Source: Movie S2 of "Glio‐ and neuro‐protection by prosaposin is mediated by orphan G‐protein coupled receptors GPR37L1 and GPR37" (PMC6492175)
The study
The authors use primary rat astrocytes and neurons to test whether the secreted protein prosaposin and its peptide mimetic TX14(A) act through the receptors GPR37L1 and GPR37, and what this does to cAMP, cell movement and survival under stress.

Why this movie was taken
It is one condition of a scratch-wound series. A 700–800 µm wide scratch is made in a monolayer of primary astrocytes from postnatal day 2 Wistar rat pups, in a 96-well plate, and imaged hourly in an IncuCyte system. Here the medium (DMEM with 5% fetal bovine serum) has had prosaposin removed with an antibody; no TX14(A) is listed for this movie. Other movies show full medium, added TX14(A) and receptor knock-down. Single panel, 1.01 x 1.09 mm, scale bar 200 µm; the printed clock runs from day 0, 0:00 to day 2, 0:00. No fluorescent marker is described; the orange overlay is not explained and is probably the software's cell mask on a grey transmitted-light image.

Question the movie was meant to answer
How do astrocytes at the wound edges and the cell-free gap behave over two days in medium without prosaposin?

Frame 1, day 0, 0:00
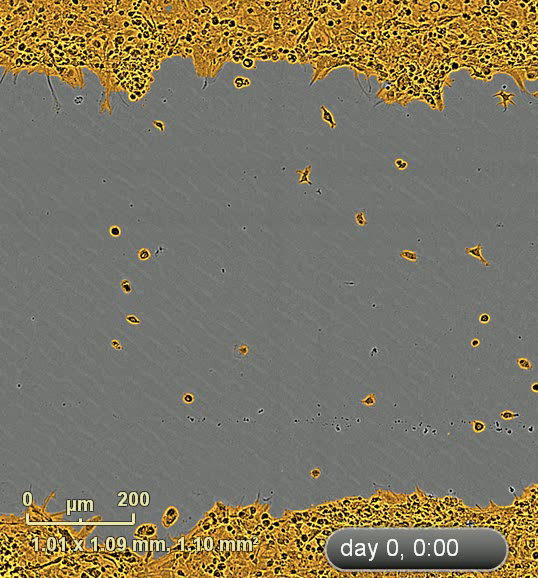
This is a sheet of primary rat astrocytes that has just lost a strip of cells, leaving two facing edges with bare substrate between them. In other scratch studies, astrocytes facing free space polarise: Cdc42 and Rac drive actin protrusion, microtubules and the centrosome orient forward, and the cells advance slowly while still held to neighbours by N-cadherin. Spreading and division can also help fill the gap. Prosaposin, which astrocytes themselves can secrete, is proposed to act through GPR37L1 and GPR37, thought to couple to Gi and lower cAMP. Removing it from the medium asks whether edge cells still advance without that supply, although the cells may replace some of it.

At time zero the wound is fresh and open, roughly 800 µm across. Neither edge yet has an organised front: the margins are ragged, with short spikes and a few long thin processes that are probably retraction fibres or torn cell extensions rather than new protrusions. Small round cells crowd both margins, perhaps astrocytes pushed up by the scratch or loosely attached glia lying on the sheet. About two dozen isolated cells remain in the gap, some round and some short-branched or star-shaped, so they are poorly spread. Whether they are survivors, resettled cells or another glial type cannot be told here.

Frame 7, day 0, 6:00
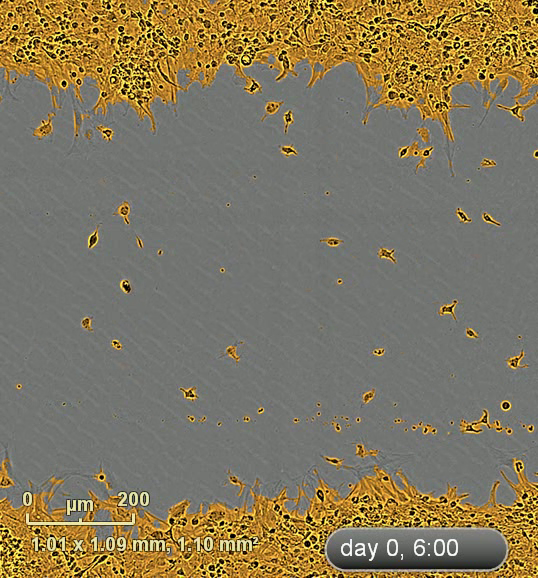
The edge astrocytes have polarised into the wound even though prosaposin was removed from the medium. Over six hours both margins change from ragged fringes to rows of tapered, gap-facing processes, the longest reaching roughly 100 µm beyond its lobe. Protrusion runs ahead of cell-body movement: bays between the lobes have hardly advanced, and nearly nine tenths of the bare area is still open. Probably Rac- and Cdc42-driven actin and forward-growing microtubules extend the processes while junctions hold the bodies back. A few cells have separated from the margins, some of them already very flat. Leftover prosaposin, astrocyte secretion or serum factors could support this, and this movie alone cannot show whether the rate is normal.

Many isolated cells are alive and active, so they are not simply poorly spread survivors: they wander and reshape hourly. At least three appear to divide (at about 1:00, 2:00 and 5:00), each rounding into a doublet and then separating into two process-bearing daughters. Their small size, mobility and proliferation suggest microglia, a usual minority in astrocyte cultures (PMC9138960), or oligodendrocyte precursors.

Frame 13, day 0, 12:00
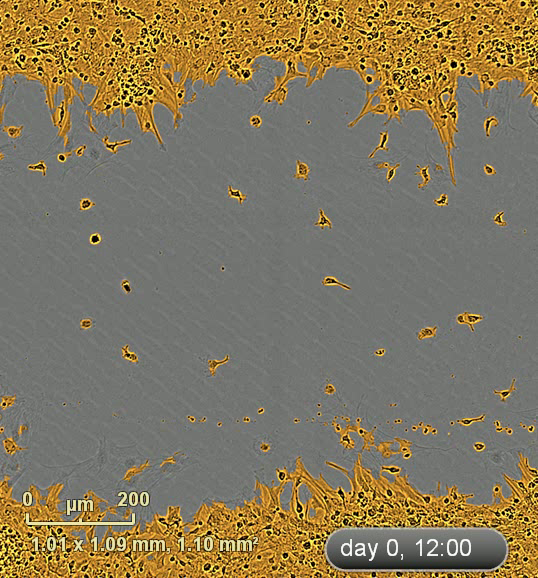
The wound edges have moved from fast process outgrowth to slower consolidation, with little forward movement of the dense sheet. The longest process on the upper margin gains only about 15 µm at its tip in six hours, all of it early, but thickens along its length, probably as cytoplasm and microtubules fill it and adhesions mature. A few neighbouring processes lengthen more, while the bays between lobes have hardly advanced; about four fifths of the bare area remains. Slow body movement suggests junctional restraint, but slow traction or low prosaposin cannot be separated here.

Very flat cells now spread ahead of both edges: in several patches along the lower one, some near the scratch debris, and in small groups beside the lobes of the upper one. They are probably astrocytes that have left the sheets, and because the mask catches only their thicker parts, it underestimates the covered area.

The small mobile cells keep shifting shape and position by tens of micrometres per hour without joining either edge. A few others stay put throughout, so motility is not uniform. One elongated cell has just rounded, perhaps entering mitosis, detaching or dying.

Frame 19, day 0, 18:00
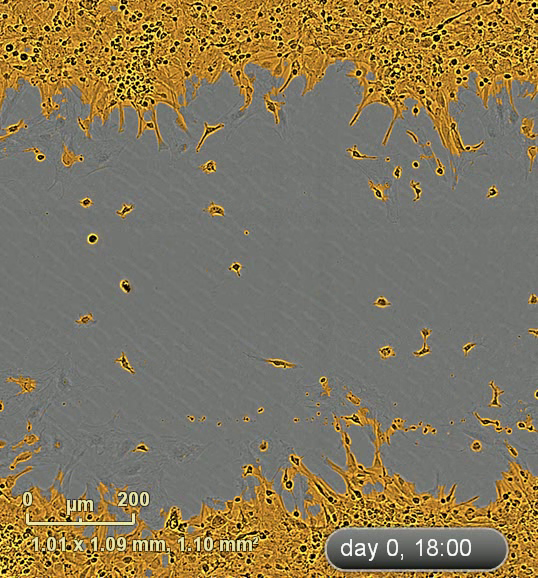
The lower edge now advances as strands of cells and as scattered flat cells, not as a continuous sheet. Edge astrocytes extend toward the flat cells near the scratch debris, and by about 15:00 the two groups meet in a narrow column. This becomes two or three thin bridges enclosing bare substrate. The outlying cells probably give the followers adhesive contacts to pull on, although overlap without true junctions would look similar.

Flat, thin astrocytes also spread farther ahead of both margins, at the left of the lower one and in loose groups beside both lobes of the upper one. The upper margin's longest process has stalled: its tip barely advances as its base broadens. The bays still lag, so after 18 hours without added prosaposin cells can leave and spread, but collective advance remains patchy.

Small cells keep roaming; one pair separates early, either after division or a brief contact. One round cell stays round and in place throughout, which argues against ordinary mitosis.

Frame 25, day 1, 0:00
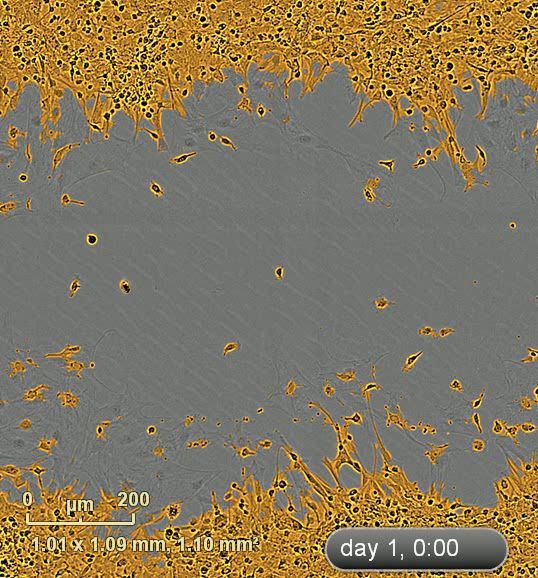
Astrocytes that left the lower edge are now building a loose, very thin cell layer in the gap. On the left, they fill spaces between earlier pioneers, and one sends a long curved process about 40 µm beyond the previous front. The dense sheet behind has hardly moved, so spreading of dispersed cells, not collective advance, gains most of the ground. Thin astrocytes also extend from the upper margin, while one of its older spikes shortens. The lower strands lengthen and remain narrow, probably under tension between outlying cells and the sheet. Prosaposin removal therefore has not stopped spreading, though its effect on speed remains unknown.

Small cells now gather over the flat astrocytes: two wander down from open substrate, then slow and branch there. Astrocyte surfaces or matrix may hold them better, revising my view that they stay apart. Another lingers beside the persistently round cell for about three hours, then leaves it intact. Microglial inspection could explain this, but so could chance contact.

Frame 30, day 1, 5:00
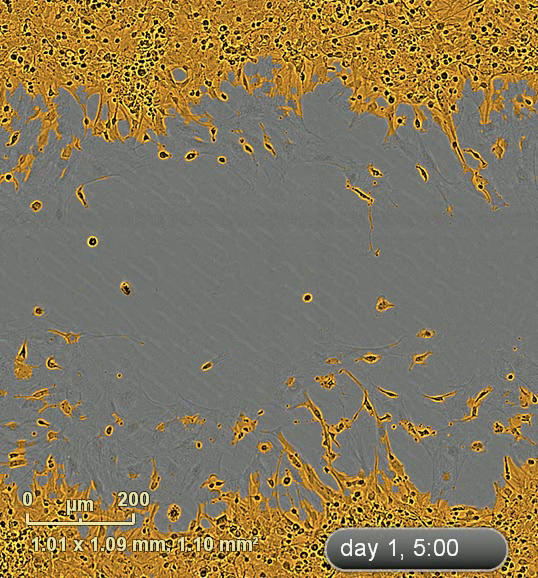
Astrocytes in the loose layers at both fronts are still spreading, while the dense sheets behind mostly hold position. Below the upper front, a very flat astrocyte sends a thin process into bare substrate; faint at first, its tip gains roughly 55 µm and now ends in a small swelling, perhaps a new adhesion. A small mobile cell sits over its base and looks like its owner, but that cell moves and rounds while the process keeps its course. The upper right strand also lengthens. At the lower left, the pioneer's long process swings from pointing across the gap to lying along the front, so exploration does not always gain ground, while flat cells behind it spread sideways. The lower strands shift and stretch as cells rearrange along them, consistent with traction. Prosaposin-depleted medium therefore still supports protrusion, but the middle remains open.

More small cells now collect along the upper front, including one that crosses from bare substrate, which supports a preference for astrocyte surfaces or matrix. Others pause in the open: one moves roughly 70 µm early and then stays put, and another rounds by 3:00 without visibly dividing. Mitosis, resting or stress are all possible.

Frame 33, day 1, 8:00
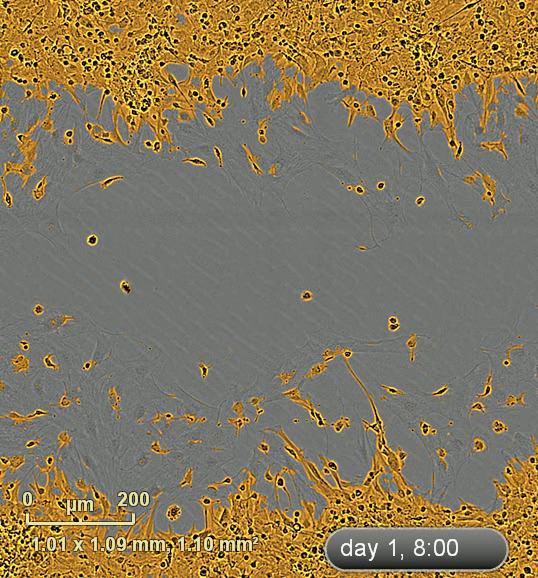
Astrocytes are now exchanging strand-like links with the dense sheet for a separate, loose front. The middle lower strand thins, then parts near its base, leaving its outer cells with the pioneers. The upper right strand also opens a gap behind its outermost cells. Traction probably exceeded adhesion, although threads too thin for the mask may remain. The right lower strand holds: its outer span straightens as cells gather at its base, consistent with tension. Very flat astrocytes keep spreading from both fronts, especially at the left, but the middle stays open and about half of the original bare area remains.

Below the upper front, the flat astrocyte's process bends at its end and gains no ground, while the small cells over it move back and round up.

Elsewhere a tight doublet appears within an hour, but the local cell count does not clearly rise, so meeting is as plausible as division. A mid-gap round cell stays single, making mitosis less likely there.

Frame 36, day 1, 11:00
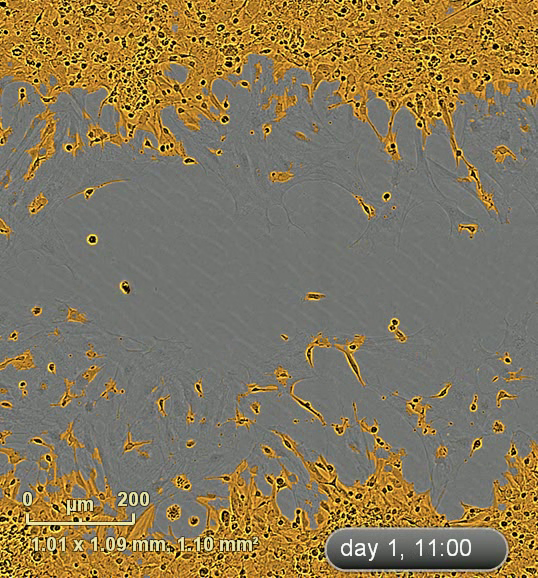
The lower edge has lost its last long link to the pioneers. The right strand, still whole at 9:00, parts in mid-span by 10:00; the outer piece then shortens toward the pioneers while a stub stays on the sheet, as expected if tension broke it. The pioneers stay in place, so they no longer depend on that visible link.

The upper right behaves differently. A new chain of bodies spans about 130 µm at 9:00 and disperses within an hour, while the strand I described as opening becomes continuous again. Strands are therefore partly small mobile cells, probably crawling over flat astrocytes, and their breaks are weaker evidence of traction than I implied.

Flat astrocytes keep gaining ground slowly, most clearly at the far left, but a bare strip remains.

The mid-gap cell, round since about 3:00, elongates again without dividing, which argues for reversible rounding over mitosis or death. The two other long-lasting round cells nearby stay unchanged.

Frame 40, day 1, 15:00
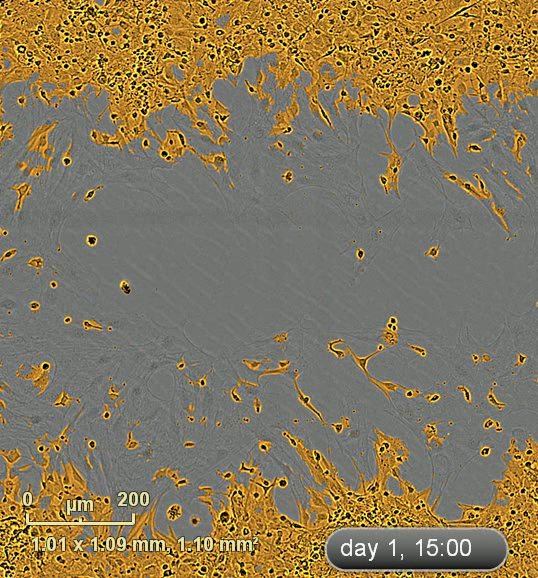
Astrocytes from the two sides have now met at the far left, as flat cells and not as dense sheets: bare substrate there was over 100 µm wide at 11:00 and is almost gone by 15:00. Overlap or contact cannot be told apart. Farther along, below the forked upper strand, a very flat astrocyte replaces older processes with a new one whose tip lies roughly 70 µm deeper in bare substrate after four hours, narrowing the gap without bridging it. Slow lamellar protrusion with new adhesions probably drives both, so prosaposin-depleted medium still permits spreading after 39 hours.

The small cells move faster and seem to follow the astrocytes. One crawls about 80 µm along that flat cell in two hours, then rounds near its tip. The mid-gap cell leaves bare substrate and appears to join the lower pioneers by 14:00, again suggesting that it prefers astrocyte surfaces or matrix.

Strands remain fluid. The fork loses one root while its outer body barely moves, and a round cell below it elongates, then apparently joins it. The right strand opens, nearly reconnects, then opens again, fitting mobile bodies better than a single tension break. The lower sheet's stub broadens into a lobe, while the two left round cells remain unchanged.

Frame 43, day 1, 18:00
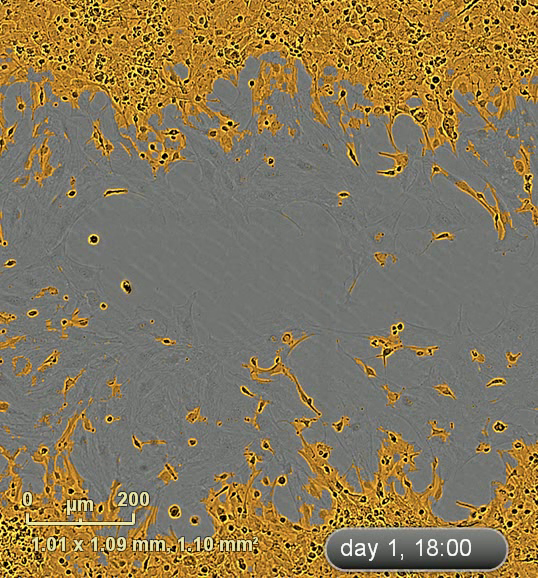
The loose astrocyte layer at the lower left is sealing its own gaps as well as advancing. An oval of bare substrate roughly 60 µm long narrows between flat cells and is no longer distinct by 18:00, probably because neighbouring lamellae spread over it. At the front, a flat astrocyte raises a thin process about 50 µm into the wound, mostly by 17:00. The far-left meeting of the two loose layers has widened to roughly 150 µm of the wound's length, leaving a smooth concave border on the remaining gap, although such thin cells leave exact limits uncertain. The middle stays open and the dense sheets barely move, so flat cells still do most of the covering without added prosaposin.

Below the upper fork, the flat astrocyte's tip gains little, while the round cell near it spreads again, another case of reversible rounding. The fork's outer body draws back toward the sheet, through recoil or crawling. Among the lower pioneers, a branched chain gathers, then separates into individual bodies, again fitting transient contacts between mobile cells. The two left round cells remain unchanged.

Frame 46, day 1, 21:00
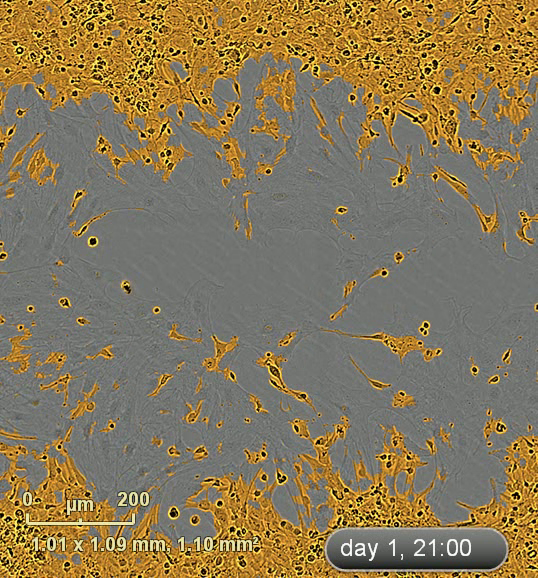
The two fronts of loose astrocytes, already joined at the far left, have now almost met in mid-wound too. Below the upper fork, the flat astrocyte's leading process resumes growing and gains roughly 40–50 µm, mostly by 20:00, ending within about 25 µm of a lower pioneer's process. That process, only a faint thread at 18:00, thickens along its length, probably as cytoplasm fills it. Contact cannot be confirmed, and bare substrate remains on either side.

Elsewhere, thin exploratory processes give way to sheets: the lower-left spike broadens into a fan, and the upper mid-front's curved process is replaced by a wider flat margin. Probably the first adhesions let branched actin spread the membrane between them. Lamellar spreading still does most of the covering in prosaposin-depleted medium.

Around the upper tip, a branched mass forms at 20:00 and becomes separate bodies by 21:00. Small cells gathering and dispersing fits this, although transient thickening of the astrocyte could contribute. The two left round cells remain unchanged, though a flat astrocyte's edge has now reached the lower of them.

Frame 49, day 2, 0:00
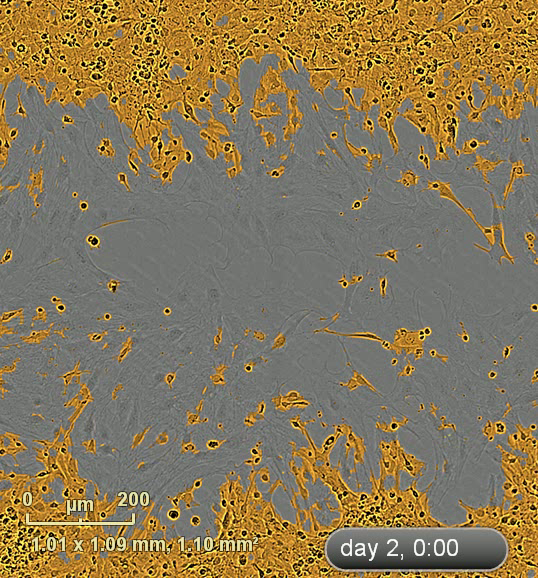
The astrocytes have now bridged mid-wound with thin processes as well, though they have not resealed it: roughly a fifth of the original bare area remains. Below the upper fork, the descending process reaches the lower pioneer's process, and by 23:00 they form a continuous V. By midnight its upper arm is thinner but still visibly close, so this could be an early adhesion or simple overlap; true junctions cannot be shown. Another lower cell extends a fine process roughly 35 µm to that pioneer's stem. Flat lamellae from both sides also nearly converge in mid-wound, leaving bare pockets between them.

After 48 hours in prosaposin-depleted medium, the upper dense sheet has advanced only about 50 µm on average, so spreading of loose cells did most of the covering. The full-medium movie differs sharply: its upper sheet gains about 200 µm in one day and its bare substrate is gone by about 29 hours. Depletion therefore goes with slower closure and above all with loss of the following sheet.

The two left round cells finally differ. A small cell presses against one by 22:00. The other, already reached by an astrocyte's edge, shifts about 25 µm between 22:00 and 23:00 and becomes irregular. Being carried by the lamella, respreading or blebbing could explain that.

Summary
Wounded astrocytes gain free space on one side, and in other scratch studies this polarises them through Cdc42 and microtubules (PMC5869003). Here the edges changed from ragged fringes at 0:00 to gap-facing processes by 6:00, some about 100 µm long. These processes then slowed and thickened (12:00), while very flat cells, probably astrocytes, left both sheets and spread as loose fronts. The bare area shrank almost steadily, to about 80% at 12:00, 60% at day 1, 0:00 and 20% at 48 hours. Strands linked the lower sheet to its pioneers by 18:00, but the long ones parted by day 1, 11:00 without pulling the pioneers back. Flat cells from both sides met first at the far left, by about day 1, 15:00; lamellae then widened and sealed holes, and thin processes met in mid-wound at about 23:00. The upper dense sheet advanced only about 50 µm. Small mobile cells, perhaps microglia or oligodendrocyte precursors, divided, roamed the gap and increasingly collected where astrocytes had spread. Residual prosaposin, astrocyte secretion or other serum factors could have supported the spreading.

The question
In prosaposin-depleted medium, edge astrocytes still polarise, leave the sheet and cover most of the gap in two days, but as thin, dispersed cells, and closure is incomplete. Compare 0:00 (open gap), 18:00 (patchy pioneers), day 1, 15:00 (far left joined, middle bare) and day 2, 0:00 (thin bridges, bare pockets). The companion movies show that this is slow. In full medium the bare area is about 54% at 12:00, 6% at 24 hours and gone by about 29 hours; depleted medium with TX14(A) gives about 52% and 11%, closing by about 32 hours. With both receptors knocked down, TX14(A) does not rescue (about 81% at 12:00, 62% at 24 hours), whereas the control knock-down closes normally. Depletion therefore probably slows closure through a signal that needs these receptors. Each condition is one field, so this is a comparison and not a statistic. Nothing here reports cAMP, receptor activity or how much prosaposin remained, and prosaposin signalling through these receptors has not been confirmed in some other studies (PMC9025225). Astrocyte division and migration cannot be fully separated.

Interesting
1. Thin cells lead in full medium too; what is missing here is the dense sheet that follows them. There it gains about 200 µm in a day, here about 35 µm. Prosaposin signalling may therefore be needed less for protrusion than for moving cell bodies together, or for dividing to fill behind. I am confident of the pattern, not of the cause. Track nuclei with N-cadherin and EdU labelling in each condition. Because the mask misses thin cells, a membrane dye should also check whether mask-based closure distorts the size of the effect.

2. Small cells seem to favour astrocyte-covered ground (day 1, 0:00 to 15:00), perhaps through adhesion, matrix or attractants. Confidence is moderate, since spreading astrocytes also raise the chance of encounter. This well began with more isolated cells in the gap (about 24) than the full-medium well (about 9), so they could also differ between wells by chance. Stain for Iba1 and Olig2, compare with patterned astrocyte matrix, and deplete these cells, which might themselves supply or respond to prosaposin.

3. One round cell holds its place from 0:00 until day 1, 22:00. A thin astrocyte edge reaches it by about 21:00, and between 22:00 and 23:00 it shifts about 25 µm and becomes irregular. Contact may have carried or revived it, or it may be dying. Confidence is low, from one cell. Use viability and caspase dyes with minute-interval imaging.

